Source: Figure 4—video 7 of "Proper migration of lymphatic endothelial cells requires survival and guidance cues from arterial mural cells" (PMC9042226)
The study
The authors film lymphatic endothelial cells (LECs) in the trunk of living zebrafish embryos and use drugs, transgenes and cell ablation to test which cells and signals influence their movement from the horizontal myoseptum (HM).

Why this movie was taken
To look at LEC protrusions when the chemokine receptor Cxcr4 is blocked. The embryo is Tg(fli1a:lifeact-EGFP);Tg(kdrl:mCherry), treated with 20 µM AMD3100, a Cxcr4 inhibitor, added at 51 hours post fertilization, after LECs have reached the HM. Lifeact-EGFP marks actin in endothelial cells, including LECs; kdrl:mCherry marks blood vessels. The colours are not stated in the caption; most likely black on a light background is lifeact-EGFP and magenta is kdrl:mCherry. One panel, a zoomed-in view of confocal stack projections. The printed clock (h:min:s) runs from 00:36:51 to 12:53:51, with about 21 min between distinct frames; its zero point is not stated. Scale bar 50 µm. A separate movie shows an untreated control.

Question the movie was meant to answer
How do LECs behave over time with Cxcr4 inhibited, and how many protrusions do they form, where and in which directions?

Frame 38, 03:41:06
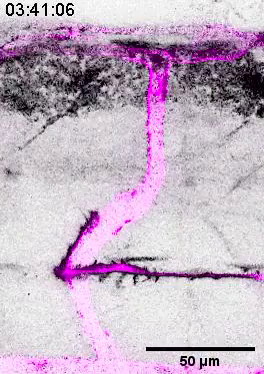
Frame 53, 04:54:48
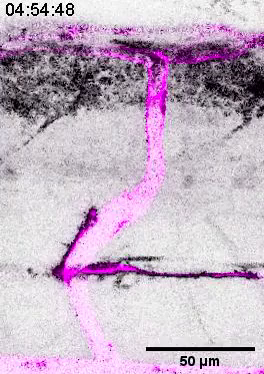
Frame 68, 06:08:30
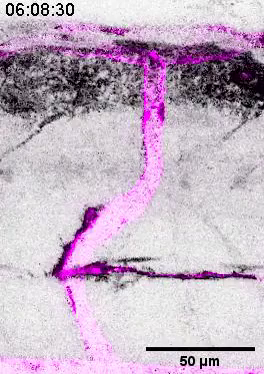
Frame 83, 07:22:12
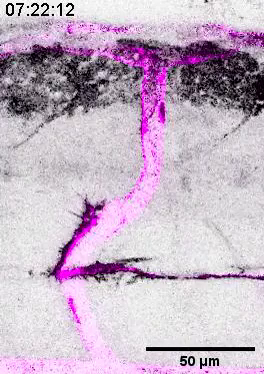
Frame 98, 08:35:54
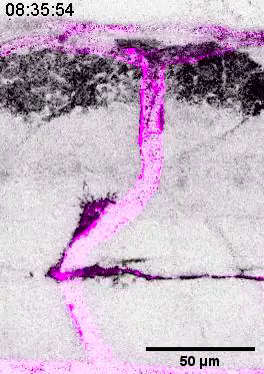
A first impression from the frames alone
A kdrl-bright endothelial front moves ventrally and outpaces the thickening, as if one crawling cell is outlined. Frames: a boundary between bright and dim kdrl:mCherry wall, sharpened into a transverse band around 07:59-10:26, moves ventrally by very roughly 25-30 µm over the movie. The lifeact- and mCherry-rich thickening on the opposite wall moves about 20 µm, then nearly stops after about 10:26. The two lie almost level at 06:08, but the boundary is clearly ahead later. From about 06:45 a diagonal lifeact line also crosses the vessel between them. Inference: the bright region may be one endothelial cell (or a pair) with the band as its leading edge or junction, the diagonal as a junction and the thickening as a nuclear region. The notes treated these as separate shifts; together they suggest directed endothelial migration with the cell body lagging, in a vessel assumed to be arterial.

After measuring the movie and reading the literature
Vessel wall cells creep down a trunk vessel
In one drug-treated zebrafish embryo, an actin-rich patch of the wall of one small trunk vessel moved down from its top end over about nine hours, its front edge ahead of a thick spot, and similar spots moved down in two neighbouring vessels; the colour that marks the patch is actin, not the blood-vessel label as first thought.

Several needed tests cannot be run: there is no nuclear or junction label, flow record, arterial marker or second treated lifeact embryo. Cell identity, direction relative to flow and any drug effect are therefore untested.

What moves is real, but the colour misled. The movie has 21 time points 36 min 51 s apart. Its display is additive: green carries inverted lifeact alone, while red and blue carry inverted lifeact plus mCherry and saturate. The vessel is kdrl-positive on both sides of the reported front. The 'kdrl-bright boundary' separates lifeact-high from lifeact-low endothelium.

In the lifeact channel of this one vessel, a segment enters from the dorsal end and its lower edge advances about 27 um along the left wall between 04:17 and 12:53. The same tracker on the centre or right wall gives only about 11 um, so the front is uneven. The opposite thickening moves about 16 um and then stays near 57-58 um. Drift is small. A second thickening on the other wall makes two or more cells likelier than one.

The overview of the same embryo gives a mixed count. Thickenings move ventrally in 3 of 3 lifeact-low vessels, by 16, 8 and 20 um, but an equally clear front appears in only 1 of 4 vessels. In the lifeact-high vessel the lower thickening moves about 9 um dorsally. In the one trackable lifeact-low control vessel a wall spot shows no net ventral motion (-3 um), although its track has an excursion. Control nuclei mostly shift by no more than uncorrected image drift, with exceptions, so that control is weak.

The best reading, about 75% for this vessel, is ventral migration and rearrangement of blood endothelial cells, the leading edge extending ahead of the cell body. Actin up-regulation spreading through fixed cells, or cell elongation with widening, remain possible.

The source paper analyses lymphatic cells in this experiment; Figure 4E shows stills of the vessel without comment on it. Figure 4-figure supplement 1 was not opened. The nearest paper reports ventral polarity against flow and slight ventral movement in arterial intersegmental vessels (PMC6737902). Another reports upstream migration in venous but not arterial ones (PMC6294260). This is a new case of a known kind: one detailed example, later in development and under AMD3100, with no demonstrated link to the drug.

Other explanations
1) Display, drift, focus or bleaching moves the boundary: true for the 'kdrl' label, which is a display effect. Against for the motion: drift is small and neighbouring spots move by different amounts. 0.05 for the motion.
2) Lifeact rise or junction remodelling spreading through stationary cells: fits the front, fits a travelling discrete thickening less well. Not excluded without nuclei. 0.15.
3) Cell elongation or lumen widening without net translocation: the front outrunning the body and possible widening fit; 16 um travel of the thickening fits less. 0.2 as main cause, overlapping the main reading.
4) Perivascular cell (mural cell or LEC): the thickening is kdrl-coloured and in the wall outline, and the LEC is separate below. 0.05.
5) AMD3100-specific effect: for, 3 of 3 lifeact-low vessels in the treated embryo versus no net ventral motion of 1 control spot (-3 um). Against: one embryo per condition, v3 dorsal, control spot track has an excursion of about 10 um, and control vessels are mostly lifeact-high and not matched. 0.08.

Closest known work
Nearest, PMC6737902 (passages opened): most aISV ECs polarise ventrally against flow (60%, 105/175), and tracked nuclei in future aISVs stayed largely in place or moved slightly ventrally; NICD-overexpressing cells moved ventrally. Same: vessel class if v1 is arterial, and direction. Differs: about 32-54 hpf, no drug, no lifeact-high front. Left as new: only one detailed example of a lifeact-high segment advancing about 27 um with a lagging thickening, after 51 hpf under AMD3100.
PMC6294260 (passages opened): upstream migration displaces arterial cells in venous ISVs; 'no evidence of EC migration in arterial ISVs'. Same: one EC population replacing another in an ISV. Differs: venous, dorsal; conflicts with an arterial reading here.
PMC7719186 (passages opened): cxcl12b/cxcr4a in arteries, smooth-muscle recruitment and aortic diameter; no ISV migration in those passages.
PMC4895482 and PMC4401640 (openings only): flow-dependent polarisation; polarised migration in regression.

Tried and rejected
Magenta excess as an mCherry measure: invalid once the additive display was recognised. Change-point and half-height fronts: unstable. Centre-only and right-only front tracks gave about 11 um, not 27; kept as adverse. Blob tracks of v2 and v4: flat, locked to dorsal tissue, replaced by a bar filter. The v3 lower thickening in the same call moved dorsally about 9 um; kept as adverse. Control v1 and v3 tracks in a check wandered (-6.9 and +3.2 um) and are not used; control v1 redone in a check (net -3 um) with an excursion of about 10 um down and back, probably capture of a passing object. Nuclear DMSO kymograph was read by eye, with no scale bar and about 5-7 px downward drift not removed from the vertical axis; in lymphatic-label-negative vessels shifts are near that drift, one nucleus appears to divide with a daughter moving ventrally, and one nucleus in a label-positive vessel moved ventrally further than drift. It is weak as a negative control. Front-coupled widening: suggestive only.

